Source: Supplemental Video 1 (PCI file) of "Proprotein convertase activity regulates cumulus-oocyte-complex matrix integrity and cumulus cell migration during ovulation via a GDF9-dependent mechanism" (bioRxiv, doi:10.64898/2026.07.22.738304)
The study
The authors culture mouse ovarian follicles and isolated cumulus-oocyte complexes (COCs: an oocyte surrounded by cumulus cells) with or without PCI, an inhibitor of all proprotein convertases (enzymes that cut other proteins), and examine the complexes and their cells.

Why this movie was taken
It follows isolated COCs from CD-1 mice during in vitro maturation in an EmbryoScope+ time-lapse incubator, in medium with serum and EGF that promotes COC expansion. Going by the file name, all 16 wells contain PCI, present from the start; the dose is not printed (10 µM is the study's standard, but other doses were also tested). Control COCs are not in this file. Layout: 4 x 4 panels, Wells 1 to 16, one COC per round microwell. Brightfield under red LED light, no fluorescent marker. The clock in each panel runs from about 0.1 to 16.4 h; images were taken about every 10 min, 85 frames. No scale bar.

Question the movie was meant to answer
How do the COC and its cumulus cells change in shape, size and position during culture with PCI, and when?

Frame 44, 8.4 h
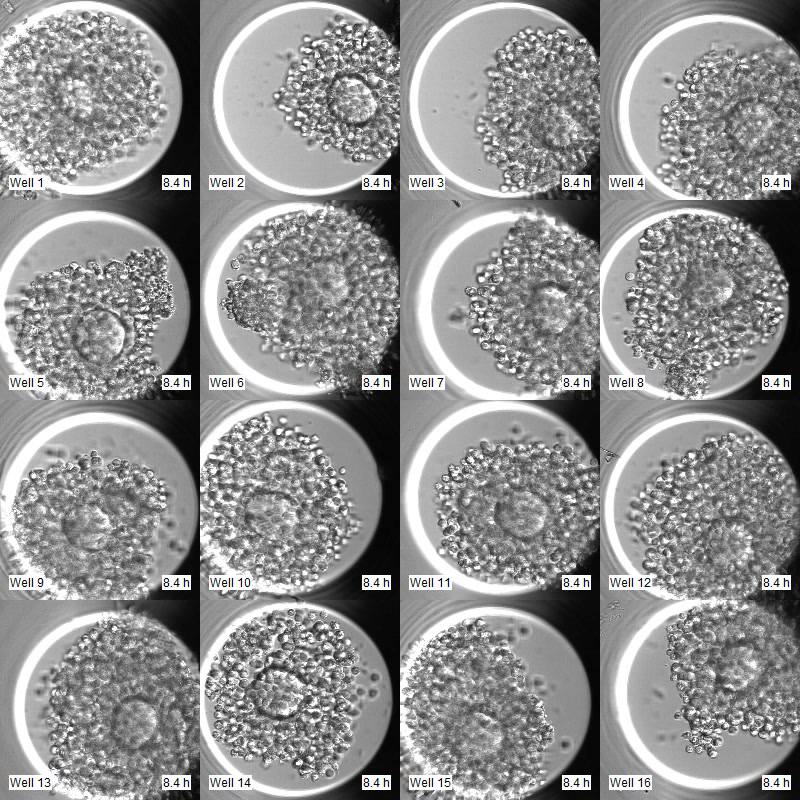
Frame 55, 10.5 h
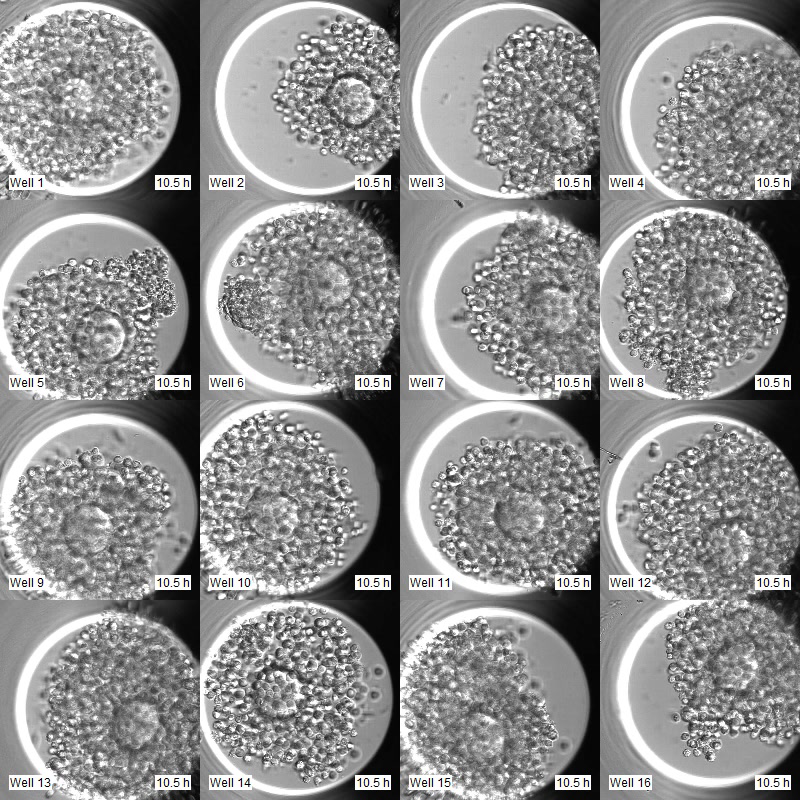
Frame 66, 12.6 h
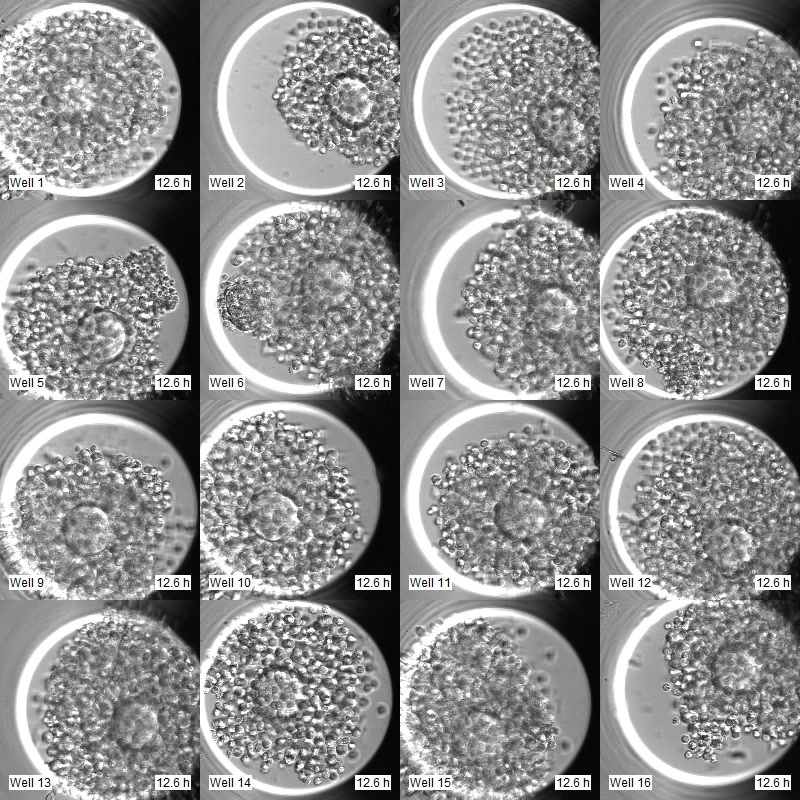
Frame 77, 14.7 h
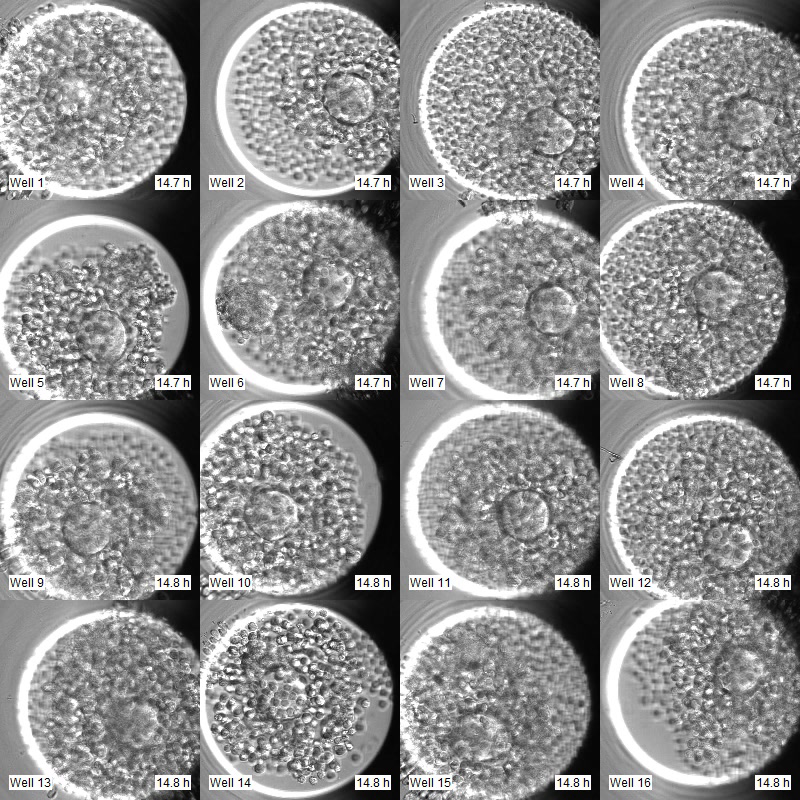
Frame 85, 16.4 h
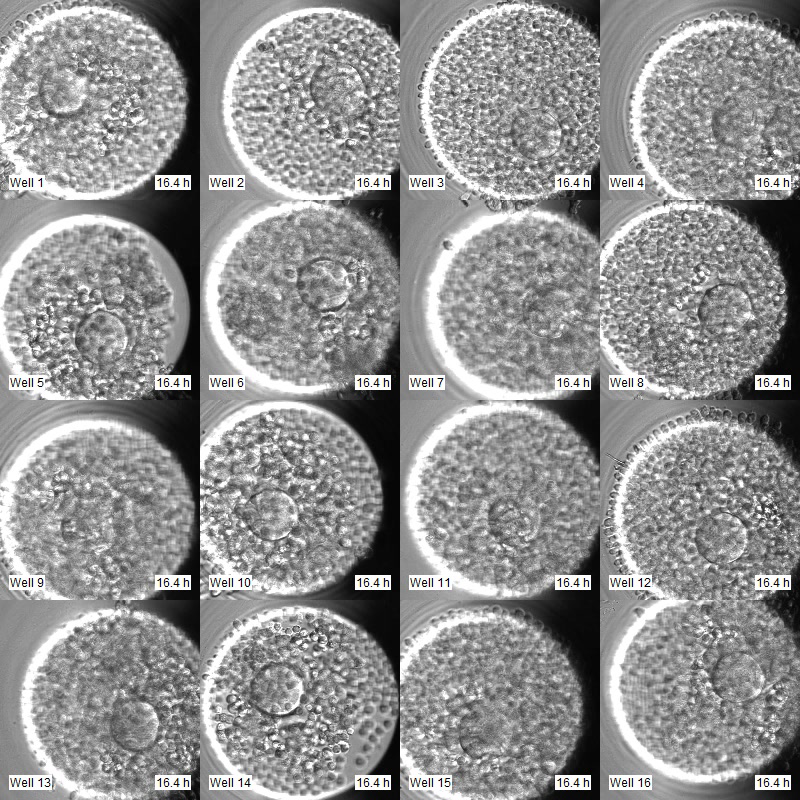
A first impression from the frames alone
Under PCI the expanded coat holds a near-static margin, then abruptly spills its cells. Seen: coats loosen gradually to about 8 h and their edges are nearly still at 10.5 h. From 11-12 h in Well 3, and later elsewhere, separate cells fill the free space within 1-2 h. Well 2 barely advances for hours and then crosses its bare floor between 13.4 and 14.7 h. Two speeds separated by a plateau argue for two processes: swelling, then failure of cohesion. Earlier notes report that untreated coats hold their margins at this age. Inference: hyaluronan is made but poorly stabilised (heavy chains, PTX3, or GDF9-dependent genes), or a late protease or adhesion change occurs. The matrix is not visible here.

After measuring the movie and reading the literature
Treated egg coats pause, then spill their cells
With the convertase inhibitor, the cell coat around a mouse egg swells and slows down, and then, mostly between 11 and 15 hours, its cells spread out and cover the well floor (14 of 14 measurable wells, against 0 of 13 without the inhibitor or with GDF9 added), an effect the source paper already reports.

A mouse egg leaves the ovary inside a swollen, hyaluronan-rich coat of cumulus cells. The first reader saw that coats cultured with the convertase inhibitor PCI expand, nearly stop, then suddenly lose their cells. The movie shows this, and the source paper says it.

I registered every well to its rim and measured how much floor is covered. Only wells with bare floor left at 10 h can show the event. In PCI, 14 of 14 such wells filled that floor, in two movies. Without PCI, with furin inhibitor II, or with PCI plus GDF9, 0 of 13 did, including wells with as much bare floor. Space alone is therefore not the cause.

The two-speed shape holds less universally. The late slope is at least twice the slope at 8.5-10.5 h in 13 of 14 PCI wells and 2 of 13 others, but it exceeds the fastest earlier slope in only 6 of 14. The plateau is mostly a slowdown, and it occurs in all arms, as in earlier work on normal coats. Three PCI wells fill without a steep late slope. Wells of one dish finish between 12.9 and 15.2 h, and Well 5 is late, not spared.

The paper states that cells detach from 12 h and reach the well edge, plots the dip and rise in velocity (Fig 1D), and shows the carpet left behind (Fig 1F). It also supports the proposed cause: PTX3, TSG-6 and HAS2 fall, hyaluronan has gaps at 12 h, and GDF9 prevents the loss. Mean hyaluronan signal at 12 h is unchanged, which speaks against simple shortage. The movies themselves show no matrix, so the cause rests on the paper's data, and which component fails first is untested.

I looked for something the paper lacks. In PCI wells the spreading cells are blurred while the old rim keeps 78-105% of its contrast (14 of 14), as if cells leave along the floor beneath a coat that still stands. But the few cells leaving coats without PCI are blurred as well (13 of 13), in Well 3 both edges move together, and Sup Fig 12C already draws release onto a surface. I could not test passive spreading against crawling, because cells move about one spacing per frame and only one focal plane was released.

Overall: a robust effect, already reported, with a small and unproven refinement.

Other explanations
1) Late active migration (the paper's wording, 'rapidly migrated'). For: IGFBP5 up, larger displacement, more adhesion to fibronectin. Against: cells look rounded and evenly spaced as a sheet. Not tested: single-cell tracks, since displacement per frame is close to cell spacing. Main cause 0.2; contributing after release 0.5.
2) Late protease or HA breakdown as trigger. For: Cemip and PLAU up. Overlaps with the best explanation; 0.3.
3) Death or toxicity. Against: live cells about 93% vs 85%, not significant, and GDF9 rescue. But n=2 replicates; 0.04.
4) Free space or position. Against: non-PCI wells with as much bare floor (DMSO 7 and 8, FII 11, PCI+GDF9 4) do not fill; 0.02.
5) Focus, drift or display artefact. Against: registration, steady brightness, second PCI movie; 0.01.
6) Jolt or medium change. Against: wells of one dish fill 2 h apart; 0.02.
7) Off-target effect of one inhibitor. GDF9 rescue argues against but does not exclude it; 0.1.

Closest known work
Nearest: PMC13419792, the source preprint as listed in PMC (opened through its PDF and figures). Same finding. What is left as new is only per-well timing and the persistence of the old rim.
PMC9562117 (passages opened): normal mouse COCs in EmbryoScope+, fastest in the first 8 h, then slower. Same early phases; no late restart in the passages read.
PMC10652338 (passages opened): old-mouse COCs, less HA, weaker matrix, altered kinetics. Same theme; no late spill in the passages read.
PMC4215230 (passages opened): PTX3 with IaI and TSG-6 crosslinks HA films. Mechanism only.
PMC10239409, PMC3507621, PMC4661386: abstract openings only.

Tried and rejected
First coverage score: hole filling closed bare floor; discarded. First line tracking: rim and debris scored as cells; replaced in a check, still unreliable where debris lies on the floor. Blur of new cells as a PCI-specific mark: failed, non-PCI wells show it too. Onset time as a separator of arms: failed. Raw frame difference not used, stage drift dominates it. Single-cell tracking not attempted. DMSO+GDF9 movie not opened (limit of 5).

